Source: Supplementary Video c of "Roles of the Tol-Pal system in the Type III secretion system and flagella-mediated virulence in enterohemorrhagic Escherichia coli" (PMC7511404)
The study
The Tol-Pal system is a protein complex spanning the inner membrane, periplasm and outer membrane of gram-negative bacteria. The authors delete tolB or pal, two of its genes, in EHEC and compare the mutants with the wild-type parent in motility, flagella, protein secretion and infection of host cells.

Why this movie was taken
It belongs to a set of three recordings (a, b, c) of bacteria in liquid culture. The caption gives no strain and the frames carry no strain label; from the order in the text, this is most probably the pal deletion mutant, with the wild-type parent and the tolB mutant in the other two. Bacteria were grown to late logarithmic phase in LB medium and filmed by phase contrast with a 100x objective. There is no fluorescent marker; bacteria appear as dark bodies with bright halos on a brown background. Single panel. Scale bar 20 µm. The frame interval and total duration are not stated.

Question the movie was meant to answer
How, if at all, do individual bacteria of this strain move in liquid medium?

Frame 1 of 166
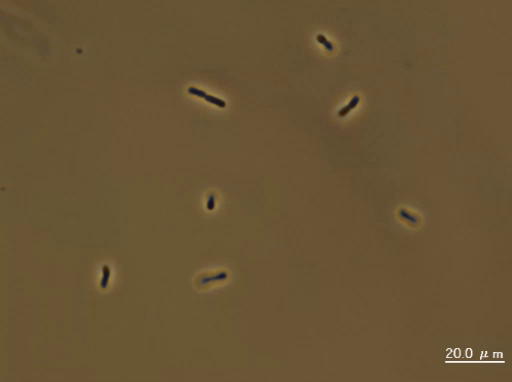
These bacteria are EHEC, rod-shaped cells with an inner membrane, a thin peptidoglycan wall and an outer membrane. In wild-type E. coli, proton flow through the MotA/MotB stators turns rotary motors that drive several helical flagella. When the flagella bundle, the cell runs at roughly 20 µm/s; when motors reverse, it tumbles. Tol-Pal also draws on the proton gradient, through TolQ/TolR (relatives of MotA/MotB), and links the envelope layers via TolB and the lipoprotein Pal. It helps pull the outer membrane inward at division. This strain probably lacks Pal, so the movie asks whether cells with a disturbed envelope can still swim.

Seven well-separated cells or joined pairs are in view. Several are constricted at mid-length, and the longest, about 13 µm, looks like two long rods still attached end to end. That fits late-log growth, and perhaps the slow separation known from other tol-pal mutants, though dividing wild-type cells also constrict. Several bodies are sharp at one end and fainter at the other, so they probably lie tilted in the liquid rather than flat on the glass. Flagella are too thin to see here, and a single frame cannot tell swimming from Brownian drift; displacement along the cell axis will be the test.

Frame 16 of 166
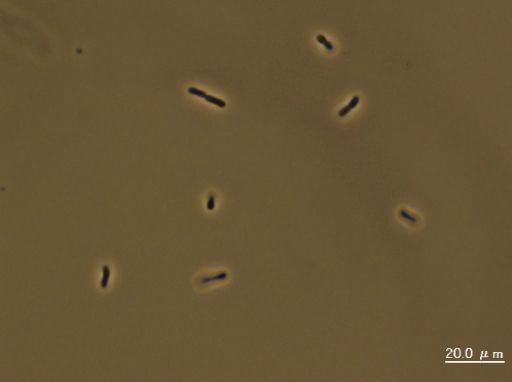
The bacteria give no information on motility yet. All seven cells or pairs keep position, heading and tilt to within 0.1 µm, with no run, tumble or spin, and the constricted pairs stay joined.

That stillness is too complete to be physiological: rods several micrometres long, free in water, must jitter and turn by Brownian motion even if dead or without flagella. Firm adhesion of every cell to the glass could suppress this, but the simpler explanation is that the recording begins with one held image. The two companion recordings also open with several frozen frames, including one in which cells run as soon as the image is released. So this stretch is probably not a real interval in the life of the cells, and it says nothing about flagella, motors, adhesion or loss of Pal. The test of swimming is whether cells later advance along their axes faster than the liquid carries them.

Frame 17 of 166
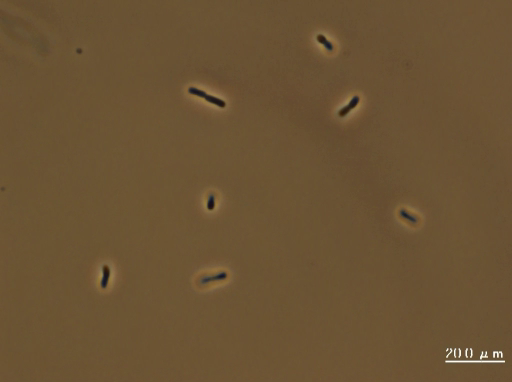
The bacteria still do not move: every cell or pair stays within about 0.1 µm of its place, with the same heading and tilt, and the constricted pairs stay joined. The change in background tone is an imaging effect, not a response of the cells or medium.

This step is no test of motility. The cell outlines match those of the preceding frozen frames, so the image is probably still being held, and a swimmer, a drifting rod and a cell stuck to the glass would all look the same. Whether these bacteria swim, and any role for the probable loss of Pal, rests on the frames in which free rods show at least their Brownian jitter.

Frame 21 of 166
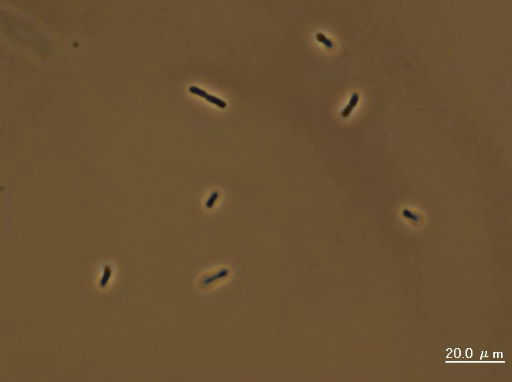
The bacteria are now seen to jitter and turn in place without swimming, which is most simply explained by Brownian motion of rods suspended in the liquid. The short central cell, which stood nearly on end, tips toward the focal plane and swings by roughly 25°. The constricted pair nearest the top-right cell turns a little over 10°, in the opposite sense, while the longest joined pair turns only about 2°. Such independent rotation argues against flow or stage movement as its sole cause, and the contrast with the longest pair fits physics, since rotational diffusion falls steeply with rod length.

All the bodies start to move within the same few frames, as expected if a held image has been released. At least several cells are free to pivot, although attachment by one pole remains possible for some. Cell centres shift by about 0.2 to 1.1 µm, while a small non-living-looking particle moves about 2.7 µm, so no cell outpaces an object that has no motor. Absent flagella or non-turning motors, perhaps following loss of Pal, become plausible, but weak motor activity cannot be excluded over so few frames.

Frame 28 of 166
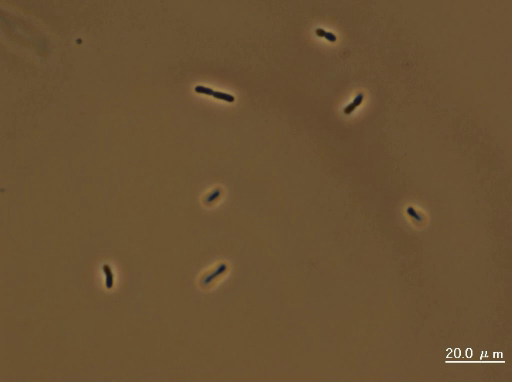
The bacteria are carried and turned by the liquid but still do not swim. Most cells and the small free particle shift about 1 to 2 µm, in directions spread over roughly 110° around a common trend, which suggests slow shared drift with Brownian steps on top. The longest pair moves roughly 2.5 µm, but more than 45° off its axis, so this is not flagellar thrust.

Rotation on top of this is individual and passive-looking: the central cell turns unevenly by about 17°, the bent cell at lower left turns about 25° in the other sense, and neighbours turn in opposite senses. Changing contrast along the bodies shows several tilting through the focal plane. The constricted pairs stay joined.

The longest pair now turns about 10°, much of it in one step midway. In water, diffusion alone would probably need seconds to turn such a long rod this far, so frames may be slower than video rate or gentle flow may help. Missing flagella or idle motors remain plausible.

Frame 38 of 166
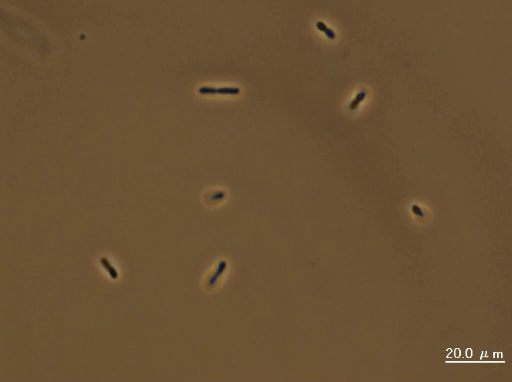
The bacteria keep tumbling passively in the liquid, with still no run. Most cells and the non-living-looking particle shift about 1 to 2 µm in roughly the same direction, so gentle flow accounts for most of the displacement. The bent lower-left cell goes farthest, about 2.7 µm, but creeps and wobbles on the way, which Brownian motion could add without a motor.

Rotation stays individual. The central cell swings toward upright, then reverses by about 40° while tilting through focus. The longest pair turns about 15° to lie nearly level, and the top pair turns about 15 to 20° in the opposite sense. Such reversals argue against a tethered cell spun steadily by one motor, and the longest pair drifts obliquely, some 35 to 50° off its axis, which argues against thrust along it.

The joint in that pair looks sharper, probably because it has rolled or levelled; the halves still move as one, so separation is not shown. Absent flagella or idle motors both remain possible, and the movie alone cannot tie either to Pal.

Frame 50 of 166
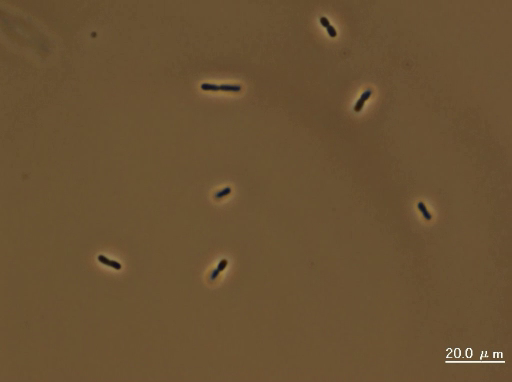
The bacteria still drift and turn without swimming, and here the non-living-looking particle gives the best control: it glides about 4 µm, farther than any cell. Most cells shift about 1 to 2.5 µm along a loosely shared trend, so slow flow, probably varying with depth, can explain their travel without propulsion.

The lower-left cell first steepens, then swings back through about 40° while its centre moves only 2 µm. For a rod about 8 µm long, diffusion alone would typically need tens of seconds for such a turn; slow frames, local flow or weak motor activity could account for it, but no run follows. The longest pair tilts about 10° and returns, its halves still joined.

The central and right-hand cells tip toward the focal plane and now measure about 5.5 and 6.5 µm, so calling the central cell "short" partly reflected its tilt. The lower-left cell now shows a shallow waist, so its bend may partly be a division site. Loss of flagella or idle motors remain unresolved.

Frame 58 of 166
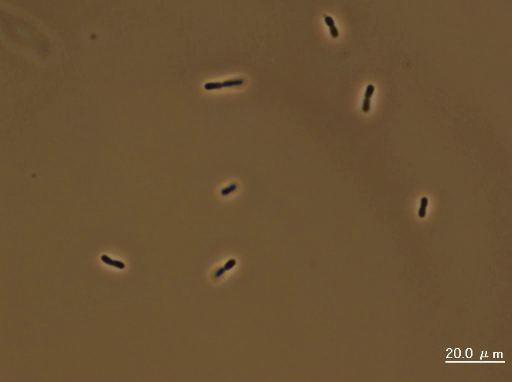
The bacteria still show no run. Most cells shift about 1 to 2 µm in a broadly shared direction, and the right-hand cell departs from that trend by only about 1.4 µm. A wild-type cell running at 20 µm/s would cover some 5 µm even if these frames were at video rate.

Turning is again individual. The right-hand cell rotates about 40° in uneven steps, while the upper-right pair turns about 20° in the opposite sense, mostly late, and its sharper end changes as it seesaws through the focal plane. The central cell swings back and forth, ending near its starting angle. Diffusion alone would typically need tens of seconds for the largest turn, so slow frames or local shear remain likely.

The particle I used as a flow control barely moves and blurs, while another fleck travels about 3 µm, so neither gives a single flow speed for all cells. The constricted pairs remain joined. Absent flagella or idle motors still both fit.

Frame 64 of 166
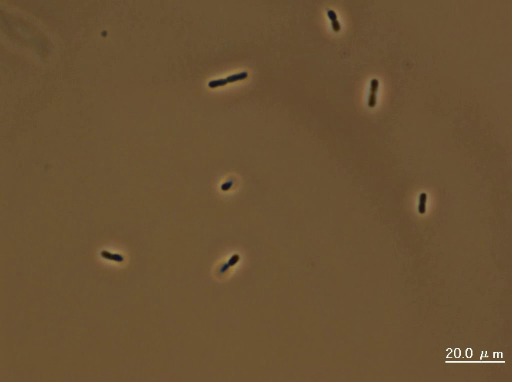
The liquid is still carrying the bacteria, and none swims. All seven cells or pairs shift about 1.3 to 2.4 µm in the same general direction, toward the side where the top pair lies, whatever their heading. The lower-left cell slides mostly across its axis, and the central cell moves almost squarely across its projected axis as it tips, which flagellar thrust along the body would not do. The longest pair and the upright rods move nearer their axes, but no faster than the rest. Two non-living-looking specks outpace every cell, travelling about 4 and 5 µm, one fading as it leaves focus, so the liquid alone can account for this travel.

The central cell tips steeply about halfway through; its far end blurs and its projected length falls to about 4 µm, so it has tilted rather than shortened. The lower-left cell steepens slightly, then swings back past its starting angle, and the longest pair turns by about 7°. Small, unsynchronised, partly reversing turns suit Brownian rotation plus weak shear. Joined pairs stay joined, and missing flagella or idle motors remain indistinguishable.

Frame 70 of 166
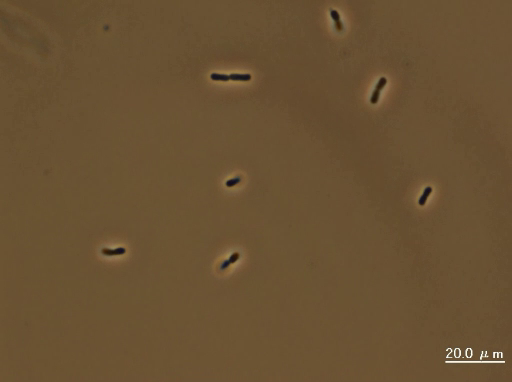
The bacteria are still carried along by the liquid rather than swimming. All seven cells or pairs shift roughly 1 to 3 µm toward the side where the top pair lies, and a non-living-looking speck moves about 2.3 µm the same way. The right-hand cell goes farthest, about 2.8 µm and nearly along its axis, but that beats the speck by only about 0.5 µm, too little to show flagellar thrust.

Four neighbours, the longest pair, upper-right pair, central cell and right-hand cell, now turn in the same sense by about 15 to 25°, at different times. Shared shear may therefore contribute more to the turning than I allowed when I stressed unsynchronised turns. The lower-left cell turns about 15° the opposite way, so Brownian rotation or local flow must also act.

The halves of the longest pair come nearly into line, perhaps through rolling or slight flexing at the division site, yet stay joined. Absent flagella and idle motors both still fit.

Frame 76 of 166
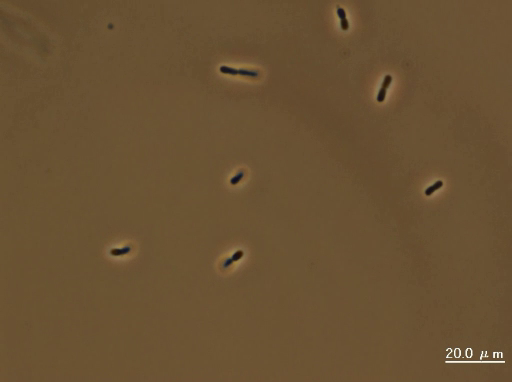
The liquid is still carrying and tilting the bacteria, with no sustained swimming. All seven cells or pairs shift about 1.5 to 4 µm in broadly the same direction as before, while the non-living-looking speck moves about 1.6 µm that way. The speck may lie at a different depth, where flow differs.

The right-hand cell again goes farthest, about 4 µm, so weak propulsion deserves a check. Its excess over its neighbours comes mainly in one short early shift near its axis; it then slides obliquely to the axis while turning, about 25° in all. That does not resemble a run, though a brief motor-driven push cannot be excluded.

The longest pair seesaws, then dips one half out of focus, its halves still joined. The central cell turns over 20° the opposite way, then partly back. This weakens my suggestion of shared shear and favours Brownian rotation plus local flow. Missing flagella and idle motors remain indistinguishable.

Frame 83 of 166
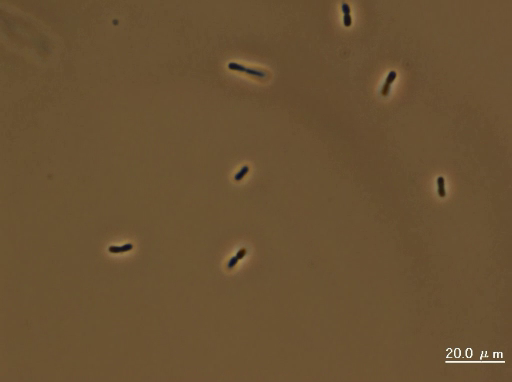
The liquid still carries the bacteria without a run: most shift about 2 to 3 µm in the shared direction, like the speck at 2.1 µm, while the lower-left cell and the lower pair move only about 1 µm.

The right-hand cell now stands out. It turns about 60° in one sense, staying about 7 µm long, while its centre moves only about 2.6 µm. Both poles move, so it is not spinning about a fixed tether. For rods this long in water, diffusion alone typically needs tens of seconds for such a turn. Unless frames are far apart or this is a rare large thermal swing, local shear or weak flagellar torque must contribute, and the movie cannot tell these apart. The cell had turned about 25° the other way just before, so the motion is not a steady spin.

Other turns still look passive. The central cell swings about 20 to 25° one way, then back past its start, and the lower-left cell levels into focus, showing its bent waist. The pairs stay joined. Absent flagella remain plausible, but some motor activity in the right-hand cell is not excluded.

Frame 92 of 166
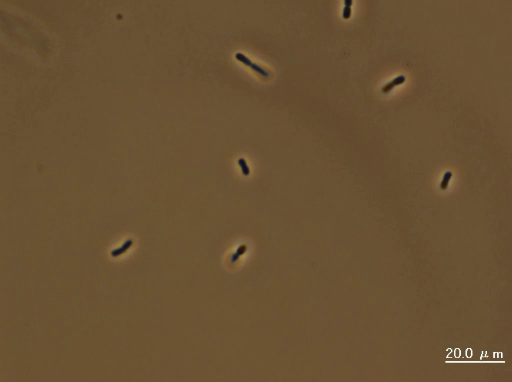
The liquid is still carrying and turning the bacteria, and none runs. The longest pair, right-hand cell and central cell each shift about 2 to 3 µm, as the non-living-looking speck does (about 2.3 µm, the same general direction), while the lower-left cell barely moves. The top pair is now partly carried out of view.

The central cell now makes the largest turn, about 65° in one sense, fastest early and slowing later, while travelling only about 2 µm, mostly along the shared drift. This weakens my singling out of the right-hand cell: large one-way turns are not special to it. The upper-right pair turns about 35°, partly in a late jump, and the longest pair about 20°, both opposite to the central and lower-left cells, so no single uniform shear explains all the turning. Brownian rotation with local flow is probable; weak flagellar torque is not excluded.

The lower pair tips one half out of focus, and the central cell shows a shallow waist, perhaps a division site. The joined pairs remaining in view do not separate.

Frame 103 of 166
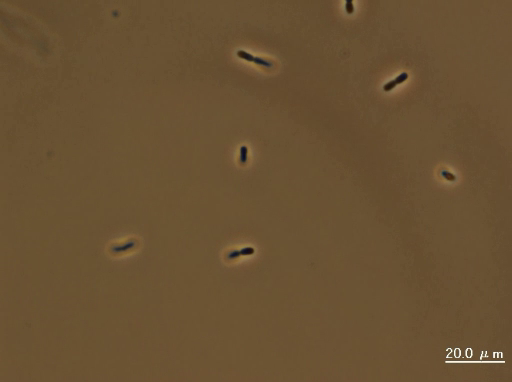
The liquid is still turning the bacteria end over end, and none makes a clear run. The right-hand cell swings through vertical in the image plane by frame 97, then tips almost on end at frame 101, shrinking to a compact spot, and lies obliquely again by frame 103. It has tilted rather than shortened. Its centre travels only about 1.5 µm, so this is reorientation without propulsion.

The central cell is the best candidate for swimming. It moves about 4 µm nearly along its axis, mostly after frame 97, while its neighbours shift roughly 0.5 to 2 µm. But a faint speck travels about 6 µm in a broadly similar direction, probably at another depth, so flow could explain this; a weak motor-driven push is not excluded.

The lower pair turns steadily by about 35° and levels, the longest pair turns the opposite way, and the upper-right pair seesaws back. The lower-left cell slips out of focus, indicating vertical drift. The joined halves remain attached. Absent flagella and largely idle motors both still fit.

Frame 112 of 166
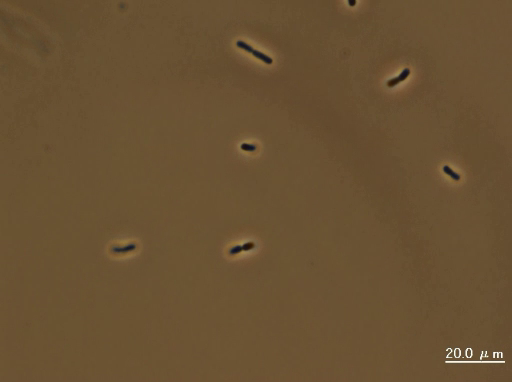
The liquid still carries and tilts the bacteria, and none runs. The central cell, my best swimming candidate, travels about 3 µm, mostly late, but a non-living-looking speck moves about 3.4 µm in nearly the same direction. Flow is enough to explain this shift, which weakens the case for propulsion.

The central cell's heading changes by roughly 75°, yet most of that comes in the last step, just after it foreshortens to a compact form. When a rod stands nearly on end, a modest tilt in three dimensions can swing its projected heading widely. I should therefore have allowed more for tilt when treating large in-plane turns as hints of flagellar torque, though the right-hand cell's earlier turn at full length is not explained this way.

The longest pair and right-hand cell level into focus, while the lower pair reverses which half is sharp. The upper-right pair now looks kinked at its division site, either flexing there or rolling to reveal an existing bend. The halves stay joined. Absent flagella and idle motors both still fit.

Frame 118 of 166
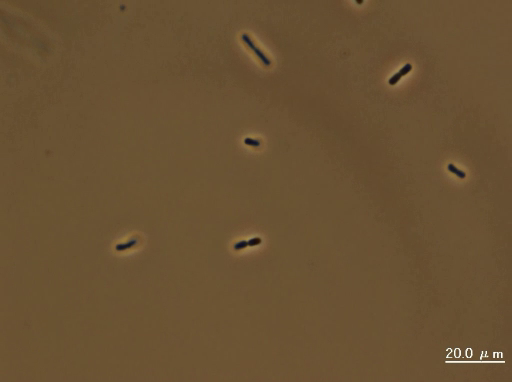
The liquid still carries the bacteria, and none makes a run. The six cells or pairs fully in view shift about 1 to 2.6 µm in a broadly shared direction. The longest pair drifts almost sideways to its axis, and the central and right-hand cells move obliquely to theirs, which flagellar thrust would not favour. The lower pair goes farthest, roughly along its axis, but too little beyond its neighbours to show propulsion. The specks hardly follow this drift, so here they cannot serve as flow controls.

The longest pair turns by about 20° in one sense, while the central and right-hand cells rock one way and back, as Brownian rotation with weak local flow would produce. The upper-right pair loses its kink as it levels into focus: the bend is reversible in view, so it reflects rolling, tilting or flexing at the division site, which the image cannot separate. Joined halves stay attached. Missing flagella and idle motors both still fit.

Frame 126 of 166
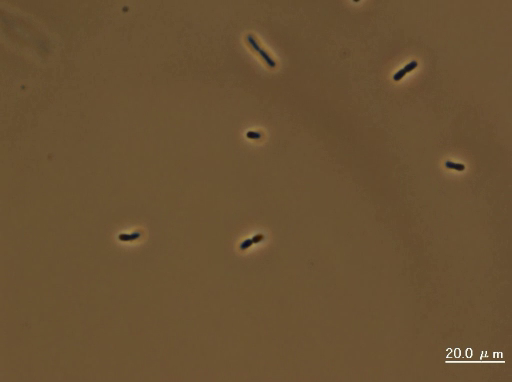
The bacteria are still pushed and rocked by the liquid, and none runs. The six fully visible cells or pairs shift about 1.2 to 3.1 µm. The two cells that best argue against thrust are the lower-left cell, which goes farthest but mostly across its long axis, and the central cell, which slides almost squarely across its own; the right-hand cell moves obliquely. The upper-right, lower and longest pairs move within about 25° of their axes, but at 2.0, 1.2 and 2.3 µm they go no farther than their neighbours.

Directions are less uniform than before: the longest pair moves away from the general drift, partly in the direction of two specks. This suggests that flow varies with depth, though Brownian steps also contribute.

The central cell and upper-right pair rock one way and back within a few frames, as thermal motion would do. The right-hand cell turns about 20°, mostly late. The lower pair turns 10 to 15° while one half dips out of focus, and its halves stay joined. This strengthens the case against sustained propulsion, but still cannot separate missing flagella from idle motors, or confirm a role for Pal.

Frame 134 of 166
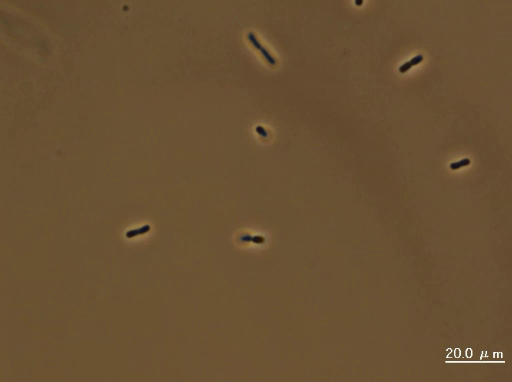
The liquid still carries and tilts the bacteria, and none runs. Two come closest to swimming: the lower-left cell moves about 3.6 µm and the upper-right pair about 3.1 µm, each within roughly 20° of its long axis. Both go slowly, mostly in small late or halting steps, and a non-living-looking speck beyond the lower-left cell travels about 3.7 µm in almost the same direction as that cell, so flow is enough to explain this. The central cell moves about as far, 3 µm, but obliquely to its axis. The longest pair and lower pair shift only about 1 µm, and part of the top pair reappears against the general drift, so carriage by the liquid is uneven.

The lower pair turns about 30°, mostly early, while its sharper half dips out of focus, a seesaw through the focal plane. The central cell turns about 35° in the same sense, mostly late, as it foreshortens to about 4 µm, so tilt probably exaggerates that turn. The right-hand cell swings about 30° the opposite way. Such unsynchronised turning fits Brownian rotation with local flow better than steady flagellar torque.

The joined halves remaining in view stay attached. Missing flagella and idle motors both still fit.

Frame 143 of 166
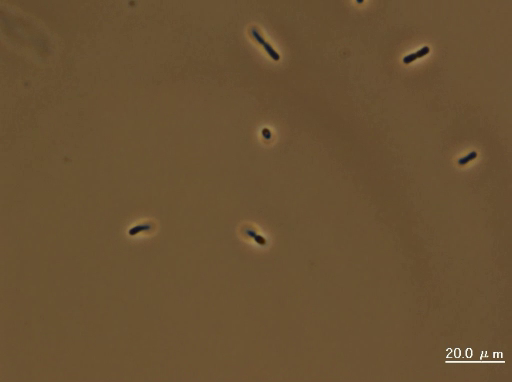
The liquid still carries and rocks the bacteria, and none runs. The upper-right pair and right-hand cell go farthest, about 3.3 µm, roughly within 25° of their axes, but a non-living-looking speck moves about 2.8 µm in a similar direction. That small excess does not show thrust. The longest pair slides about 2 µm almost squarely across its axis, while the lower-left cell barely moves; another speck travels obliquely to the main drift, so flow or Brownian motion differs between places or depths.

Most turning reverses. The longest and upper-right pairs steepen and swing back, and the right-hand cell levels, then turns the other way by about 30°. The central cell swings back and forth before tipping nearly on end, so its projected heading says little about torque. The lower pair is the exception, turning about 35° in one sense, mostly after frame 137, yet shifting only about 1.3 µm. Its halves stay joined. Such mixed rocking suits passive rods; missing flagella and idle motors both still fit.

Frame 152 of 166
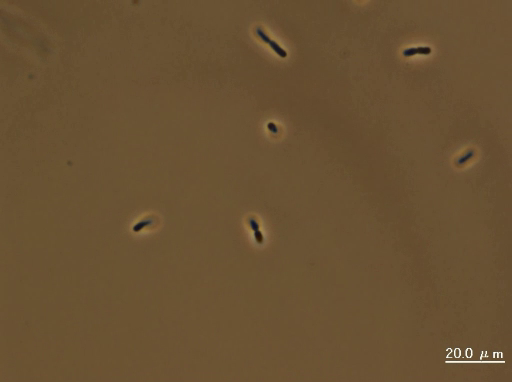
The liquid still carries and tilts the bacteria, and none runs. The central cell travels farthest, about 3 µm and mostly late, but moves almost squarely across its projected axis, the wrong direction for flagellar thrust. A non-living-looking speck moves about 3 µm within roughly 15° of the same heading, so flow is enough to explain this. The longest pair also slides mostly sideways, about 2 µm, while the right-hand cell barely moves.

The central cell tips down from nearly on end, then foreshortens again. The upper-right pair turns about 15 to 20°, mostly early, and shows its slight kink again, supporting a bend at the division site that rolling or flexing can reveal. The lower pair turns about 30° the same way, mostly after frame 149, as both halves come into better focus, while other cells turn the opposite way. Unsynchronised timing and mixed senses suit Brownian rotation with local flow. The joined halves in view stay attached. Missing flagella or idle motors both remain possible.

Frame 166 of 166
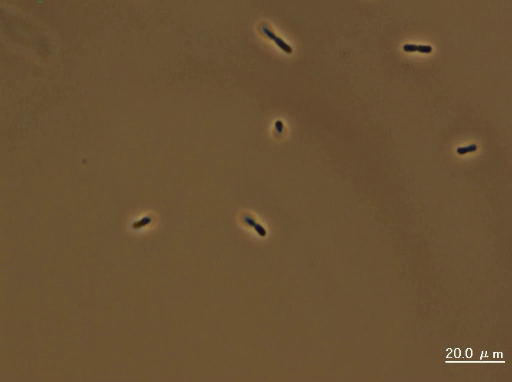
The bacteria end the movie as they have been since they first moved, carried and tilted by the liquid without a run. The six still in view shift only about 0.9 to 2.8 µm, while a non-living-looking speck glides about 5 µm, so carriage needs no motor. The longest pair again slides mostly across its axis.

Turning stays individual. The lower pair swings about 30° one way, while the right-hand cell turns about 25° the other as it levels into focus. The lower-left cell steepens, swings back and changes which end is sharp, and the upper-right pair rocks through horizontal. The central cell stays steeply tilted, so its changing heading mostly reflects tilt.

No followed cell makes a sustained run and no joined pair in view separates, so this strain appears non-swimming here. The comparison helps: in companion recording a, probably another strain, several cells do run, 18 to 53 µm within 9 to 30 frames, including a joined pair, whereas no cell followed here covered more than about 8.5 µm in 17 frames even with drift included. The method would thus have shown swimmers. Missing flagella and idle motors remain unresolved; flagellar staining and confirmation of the strain are needed before blaming loss of Pal.

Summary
Wild-type E. coli swims when proton-driven motors turn bundled flagella, pushing the cell along its axis in runs broken by tumbles. Tol-Pal also uses proton flow, through TolQ/TolR stators related to MotA/MotB, and gathers Pal at division sites (PMC7391070).

Frames 1–17 are frozen to within 0.1 µm, very probably one held image, as at the start of the two companion recordings. From frame 18 the rods jitter, turn and tilt, so they are free in the liquid. By frame 166 the six cells or pairs still in view have been carried about 21–34 µm, all in directions within 20° of each other whatever their heading. A non-living-looking particle travels about 20 µm by frame 118, within the cells' own 12–25 µm range, so flow can account for the travel. Rods slide sideways, reverse their turns and tip on end (right-hand cell, frame 101), as passive bodies do. Frame-to-frame turning is about 3° for the 13 µm pair and 8–9° for the shortest rods, the steep length dependence expected of thermal rotation. The top pair leaves the view, and no joined pair in view separates.

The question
Individual bacteria drift with the liquid and turn irregularly; no followed cell makes a sustained run. Frames 38, 76, 118 and 166 show the shared drift. Sideways sliding is clearest in frames 112–118 and 134–152 (longest pair). Frames 97–103 and 126–134 contain the most swim-like shifts, but nearby specks moved as far.

The companions give the control this movie lacks. In recording a, several cells run at about 2–3 µm per frame, for example 40 µm in 19 frames by a joined pair. Here the largest displacement in 17 frames is about 8.5 µm, drift included, and recording b likewise shows no runs. By the order in the text, a is probably the wild type and b the tolB mutant, but no recording is labelled.

The descriptive question is therefore answered fairly clearly, the cause only partly. In uropathogenic E. coli, deleting tolB reduced motility and flagella, and deleting pal also reduced motility (PMC6698795), which makes missing flagella the likelier guess. This movie cannot separate missing flagella from idle motors, nor exclude weak torque.

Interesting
First, four of seven bodies are clearly constricted pairs in frame 1, and none followed separates. Tol-pal mutants form chains, attributed to poor cleavage of septal peptidoglycan rather than only to failed outer-membrane constriction (PMC7391070), but late-log division looks the same. Recording a also contains joined pairs, and the movie is probably far too short to catch separation. Confidence is low. A joined pair swims in recording a, so joining alone does not explain the lack of runs. Timed growth movies of wild type, mutant and complemented mutant, with membrane and cell-wall dyes, would test it.

Second, the upper-right pair shows a kink that disappears (frames 112–118) and returns (frame 152). The division site may be flexible, or a fixed bend may roll into view. Confidence is low to moderate. Three-dimensional imaging with labelled membrane and cell wall could decide.

Third, the jitter may reveal the missing clock. If the rods are passive in water, their translation and single-frame rotation both imply roughly 0.3–0.7 s per frame, for rods of 6 to 13 µm. That agreement favours passive motion and makes most turns unremarkable. The right-hand cell's 60° turn in frames 76–83 remains large for this pace; a rare thermal swing or local shear is likelier than residual motor torque, with moderate confidence. True frame times, tracer beads and a non-flagellated control would settle the passive part; flagellar staining and tethered-cell assays would test the motors.

